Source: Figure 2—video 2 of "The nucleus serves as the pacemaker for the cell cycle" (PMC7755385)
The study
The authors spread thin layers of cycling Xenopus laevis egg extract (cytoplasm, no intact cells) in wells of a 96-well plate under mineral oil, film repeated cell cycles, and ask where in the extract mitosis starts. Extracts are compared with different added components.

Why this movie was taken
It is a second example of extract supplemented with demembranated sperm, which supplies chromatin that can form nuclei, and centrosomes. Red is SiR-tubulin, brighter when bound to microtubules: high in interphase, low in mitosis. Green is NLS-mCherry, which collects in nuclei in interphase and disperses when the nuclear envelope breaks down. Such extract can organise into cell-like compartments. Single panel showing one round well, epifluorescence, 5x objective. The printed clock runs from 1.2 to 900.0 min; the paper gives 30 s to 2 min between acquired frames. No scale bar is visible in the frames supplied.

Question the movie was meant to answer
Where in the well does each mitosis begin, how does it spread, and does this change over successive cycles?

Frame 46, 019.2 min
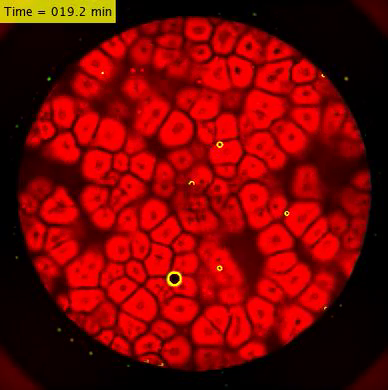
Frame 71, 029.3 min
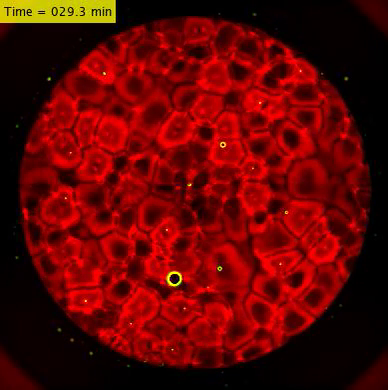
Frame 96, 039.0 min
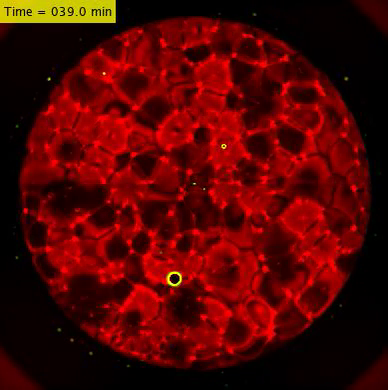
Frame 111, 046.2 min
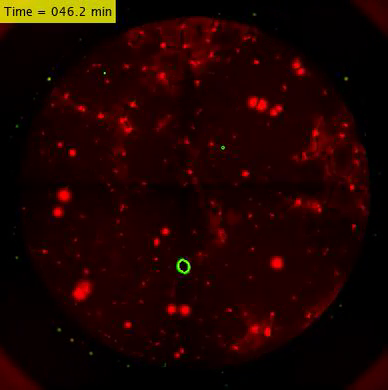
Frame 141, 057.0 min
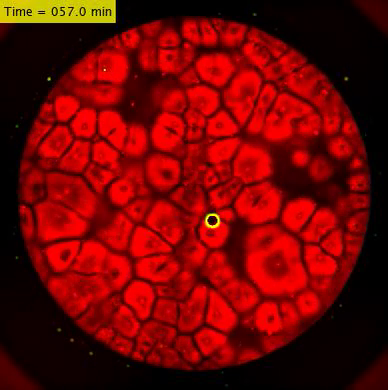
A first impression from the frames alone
The SiR-tubulin profile of interphase reverses: early cycles are brightest just after mitosis, late cycles just before it. Frames: asters are brightest soon after exit at 19, 52, 155 and 257 min, then dim before the next mitosis (26-39, 71, 284 min). From about 567 min, clearly at 619, 670 and 721 min, freshly exited cytoplasm inside the ring is dim and diffuse, while late-interphase cytoplasm ahead of the front is brightest and sharply organised. The notes describe the early sequence but not this reversal. Uniform bleaching or dye loss would lower both phases and would not swap their order. Inference: polymer recovery may have become slow and limiting, through lower energy, less active nucleators or tubulin shared among many asters. Late interphase may also have lost the process that used to dim the network.

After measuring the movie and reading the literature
Late extract cycles organise microtubules slowly after mitosis
In two wells of frog-egg extract containing sperm nuclei, microtubules in early cell cycles are brightest and most clearly patterned just after mitosis, but after about 15 cycles most of the signal returns quickly while the bright cell-like spots take most of interphase to reappear, so the cytoplasm looks best organised just before the next mitosis.

Not tested, first: raw intensities, a direct tubulin label, higher magnification and replicate wells are missing, so cause is open and every condition except sperm rests on one well.

Early in this movie, extract leaving mitosis builds large bright asters that dim as interphase goes on. Aligning each small tile to its own mitotic exit confirms it: the late-interphase mean is 0.86-0.95 of the early value until about 540 min. Then the order changes. After 630 min the ratio is 1.07, and 73-81% of tile-cycles (n=595, 421, 345) are brighter late, against 1-11% before 540 min. In mean intensity the reversal is small, and masking nuclear pixels leaves only 1.02-1.03.

The large change is in pattern. Contrast used to fall through interphase (late/early 0.71 at 90-180 min); after 540 min it nearly doubles. Bright pixels get brighter, dim pixels get dimmer, and strong foci double from about 5 to 10 per window, while the mean is already 93% of its final value one fifth of the way through interphase. Signal comes back early and is then gathered into cell-like spots. The first reader's slow polymer recovery is a smaller part. Loss of the early peak is seen directly and is gradual.

The signal outside the well is steady, the same positions switch order, and equal times after exit give opposite slopes. Colour overlap is real but nucleus-poor tiles still reverse (1.06/1.98). Limited resolution cannot be excluded because compartments are a few pixels wide.

Both sperm wells show it (the other: mean 0.79 to 1.13; contrast 0.67 to 2.05, falling back to 1.11 at the end). Phage DNA plus centrosomes shows it only in its last cycles. Centrosomes alone to about cycle 19, phage DNA alone, and nothing added do not; phage DNA alone did have rising contrast in its first cycles. In the second sperm well it first appears where nuclei are dense, then in nucleus-poor cytoplasm too; in the main movie local nuclei hardly matter. Nuclei plus age is therefore a suggestion.

The source paper plots the early profile (Fig 1B, 2G); I found nothing on the late one in the passages and figures opened, and some figure supplements remain unopened. Related work on compartment coarsening and period lengthening does not describe it in the passages read.

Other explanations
A. Slow bulk polymer recovery (first reader). For: small late rise in mean, larger in Fig 1 video 1 (77.5>88.9). Against: 93% (main) and 87% (Fig 1 video 1) of the final signal is back at phase 0.2; subtracting the mitotic level of ~27-30, about 91% and 81%. Contributes; main cause ~15%.
B. Unresolved small compartments blurred by the 5x objective and video compression until they sharpen. For: spacing near the pixel limit (autocorrelation half-length 1.5-2 px). Against: Fig 4 video 1 reaches a similar scale (1.7-1.8 px) with high contrast throughout; Fig 1 video 1 shows the effect with larger compartments (2.1-2.5 px). Main cause ~15%.
C. NLS-mCherry or chroma overlap into red. Explains much of the main movie's 7% mean rise and the first onset in Fig 1 video 1, but not the pattern change nor nucleus-poor tiles. Main cause ~8%.
D. Coarsening by aster invasion (PMC12979205). Weak-focus count and autocorrelation length barely change (11.4>12.8; 1.8>1.6 px). ~4%.
E. Fixed illumination or depth, bleaching, dye loss, rescaling: not as main cause, from same-position comparison and the steady corner. ~3%.
F. Longer interphase alone. At equal absolute times (4-20 min after exit) early cycles fall 178>144, late ones (650-730 min) rise 97>109; Fig 5 video 1 has 42-50 min interphases without a strong reversal (1.03-1.05).

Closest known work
Nearest opened: PMC7755385 (source): same data and the early post-exit peak (Fig 1B, 2G). New here: that this order disappears and then reverses in late cycles of 2 of 2 sperm wells, mainly as pattern rather than amount.
PMC12979205 (Nature 2026; opened, passages): quality of partitioning depends on matching cycle duration to autocatalytic aster growth; long interphase gives invasion and coarsening. Same: pattern changes within interphase in egg extract. Differs: coarsening, not an even state that sharpens.
PMC7314552 (Nolet 2020; opened, passages): period lengthens with time, linked to ATP or DNA; no microtubule phase profile found in passages read.
PMC5922972 (Guan 2018; opened, passages): droplet cycles lengthen, energy depletion model; a plausible setting only.
PMC12516129 (abstract only): centrosome-independent asters start compartments, need MKLP2 and Aurora B.
PMC5207775 (abstract only): autocatalytic aster growth.

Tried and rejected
Per-frame rescaling (corner constant). Fixed position (same tile compared with itself). Time stretch (absolute-minute profiles). Nuclear colour overlap (green mask; nucleus-poor tiles and mitotic-zone red): real, inflates the mean change, does not explain the pattern change. Coarsening (autocorrelation and peak counts). A strictly local nuclear cause: fits Fig 1 video 1 at 360-540 min, fails later and in the main movie. Cycle duration within a time window: inconsistent correlations. Times are interpolated between printed clocks; phases do not depend on this. All values are 8-bit compressed display values, not raw intensity.

